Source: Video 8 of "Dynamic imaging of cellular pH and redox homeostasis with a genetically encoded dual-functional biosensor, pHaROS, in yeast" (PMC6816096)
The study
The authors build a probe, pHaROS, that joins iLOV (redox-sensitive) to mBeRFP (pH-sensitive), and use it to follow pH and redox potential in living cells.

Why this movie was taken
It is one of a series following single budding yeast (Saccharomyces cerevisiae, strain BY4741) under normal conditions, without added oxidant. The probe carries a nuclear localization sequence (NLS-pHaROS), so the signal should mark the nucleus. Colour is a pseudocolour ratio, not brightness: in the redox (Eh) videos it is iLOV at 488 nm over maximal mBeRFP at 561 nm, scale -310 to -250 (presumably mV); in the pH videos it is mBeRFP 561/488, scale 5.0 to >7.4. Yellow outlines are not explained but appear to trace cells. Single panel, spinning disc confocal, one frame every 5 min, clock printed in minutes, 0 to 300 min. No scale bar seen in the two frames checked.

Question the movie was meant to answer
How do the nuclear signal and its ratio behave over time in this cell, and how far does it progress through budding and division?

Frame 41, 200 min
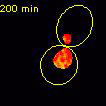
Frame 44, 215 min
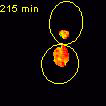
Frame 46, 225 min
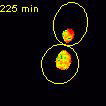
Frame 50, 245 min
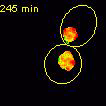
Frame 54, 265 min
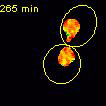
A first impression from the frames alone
The nucleus hangs across the neck as two lobes for about 105 min without completing division. Seen: both portions stay near the neck, with centres no more than about 0.8 mother diameters apart, and the bud portion repeatedly forms a tail, wedge or stalk pointing at the neck (265-295 min). The notes report neck signal in the paired recording until 300 min. Known: anaphase normally sends the two masses toward opposite cell ends within minutes. Inference: unresolved chromatin in the neck, a weak or short spindle, or a dynein-driven partial transit without anaphase could hold it. Partial transit fits the lack of sustained elongation.

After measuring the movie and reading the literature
Yeast nucleus stays stuck halfway through the neck
In one yeast cell the nucleus began to enter the bud about two hours later than in the paper's normal cell, then stayed for 105 minutes as two lobes close to the neck, which the authors themselves show and label as a cell that cannot finish mitosis.

What cannot be tested comes first: whether the lobes form one nucleus, and whether the chromosomes have divided. The movie has no envelope, chromatin or spindle marker and no z-stack, and the phenotype is seen in 1 cell, in two channels of one recording.

In the paper's normal cell the nucleus crosses the neck at 70 min and two separate nuclei are visible at 75 min. Here the bud appears at 5 min and is large by about 75 min, yet the nucleus enters it only at 195 min. Two masses are then present in all 22 frames to 300 min. The bud's share of the estimated nuclear volume rises from about 3% to 46% at 255 min and stays near half, in both channels. The rise is not smooth: the share falls at 240 and 285 min in both channels, through partial return or focus. From 260 min the bud lobe carries a tail towards the neck, its aspect ratio reaching 1.9, while the mother lobe stays round. The edge gap never exceeds 11 px, against 12-21 px after division in the normal cell's pH video.

One of the reader's arguments fails: the centre distance is no smaller than between the normal cell's separated nuclei. The abnormal features are the late start, the duration, the small gap and the tail.

The evidence on joining is mixed. The lobes are joined in 0 of 22 Eh frames. In the pH movie they join in 6 frames at low thresholds but in only 1 at a high one, and drawn outlines cross at that point. Outline-free panels and raw fluorescence in Fig. S13C show faint neck signal at 270' and 300'. I put a joined nucleus at about 65%. A stalled anaphase, a pre-anaphase nucleus pulled through the neck, and two closed nuclei lying close remain comparably likely. The movie ends at 300 min, so "without completing" means only "not by then". Imaging light is an untested cause of the delay; light does slow yeast growth.

The finding is in the source paper. The supplement titles these videos "yeast cell that cannot finish mitosis during budding", and Fig. S13C shows this cell. The text mentions incomplete budding and leaves the cause open. The phenotype is also known elsewhere: Cdc20-depleted yeast hold a nucleus whose envelope spans the neck (PMC5365125), and DNA-damaged yeast hold dynein-dependent bow-tie nuclei (PMC4572706). What is left is the time course of lobe sizes in one untreated cell, a lead of low value.

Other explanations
The first three items split as state and mechanism and overlap in part.
1. Joined, stalled or slow anaphase (unresolved chromatin or weak spindle), about 35%: fits near-equal lobes and the stalk; no chromatin or spindle marker, untested.
2. Joined, pre-anaphase nucleus pulled through the neck (dynein-type partial transit, the first reader's favourite), about 30%: DYN1-dependent bow-tie nuclei are documented; but lobes become equal and stay, and separation climbs about 6 px/h, so the reader's "lack of sustained elongation" does not single it out. Untested.
3. Two closed nuclei that stay near the neck, division finished by about 255-300 min, about 30%: supported by 0 of 22 joined Eh frames and open gaps at 285-290 min in both channels; against it, the tail and the neck signal in Fig. S13C.
4. Segmentation or outline artefact for the lobes and tail, under 5%: both channels and raw merge show them. For the neck join in single pH frames this rival remains open.
Cause, separate question: imaging light. Two-colour excitation every 5 min; light-induced growth retardation in yeast is documented. No unilluminated control; untested.

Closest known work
PMC6816096 (opened): same cell, same phenotype, called failure to finish mitosis; geometry not measured.
PMC5365125 (opened), nearest outside paper: Cdc20-depleted S. cerevisiae held with the nuclear envelope across the bud neck while chromatin and spindle move back and forth. Same geometry and long duration; differs in an imposed arrest and repeated transits.
PMC4572706 (opened): drug-induced DNA damage delay, about 65% of large-budded cells with nucleus crossing the neck, 5% without DYN1. Same shape class; differs in treatment and fixed-time scoring.
PMC9375157 (opened): mid-M arrests with nuclear and rDNA extensions crossing the neck; bow-tie shape stated for normal late metaphase/early anaphase too.
PMC7718758 (opened): excitation light slows yeast growth; bears on cause only.
PMC12577367 (search result only): chromatin bridges and abscission delay in yeast.
Left as new: only the time course of lobe sizes in one cell without added drug or mutation.

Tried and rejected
Centre separation as proof of failed anaphase: rejected, the normal cell's nuclei are as close (29-36 px). Shared lobe colour as proof of a shared nucleoplasm: hues correlate 0.46 (frame-to-frame changes 0.68) against 0.15 and 0.29 in the normal cell, but focus, red saturation and hue wrap-around confound it; not used. Joined-object count in the pH movie as bridge proof: 6 frames at low thresholds, 1 at threshold 130; outline-colour removal breaks the join at 280 and 300 min and is itself unreliable for yellow nuclei. Strictly one-way transfer: rejected, the share falls at 240 and 285 min in both channels. First control gap pass missed the outline problem; redone with a colour filter, Eh control masks still noisy.

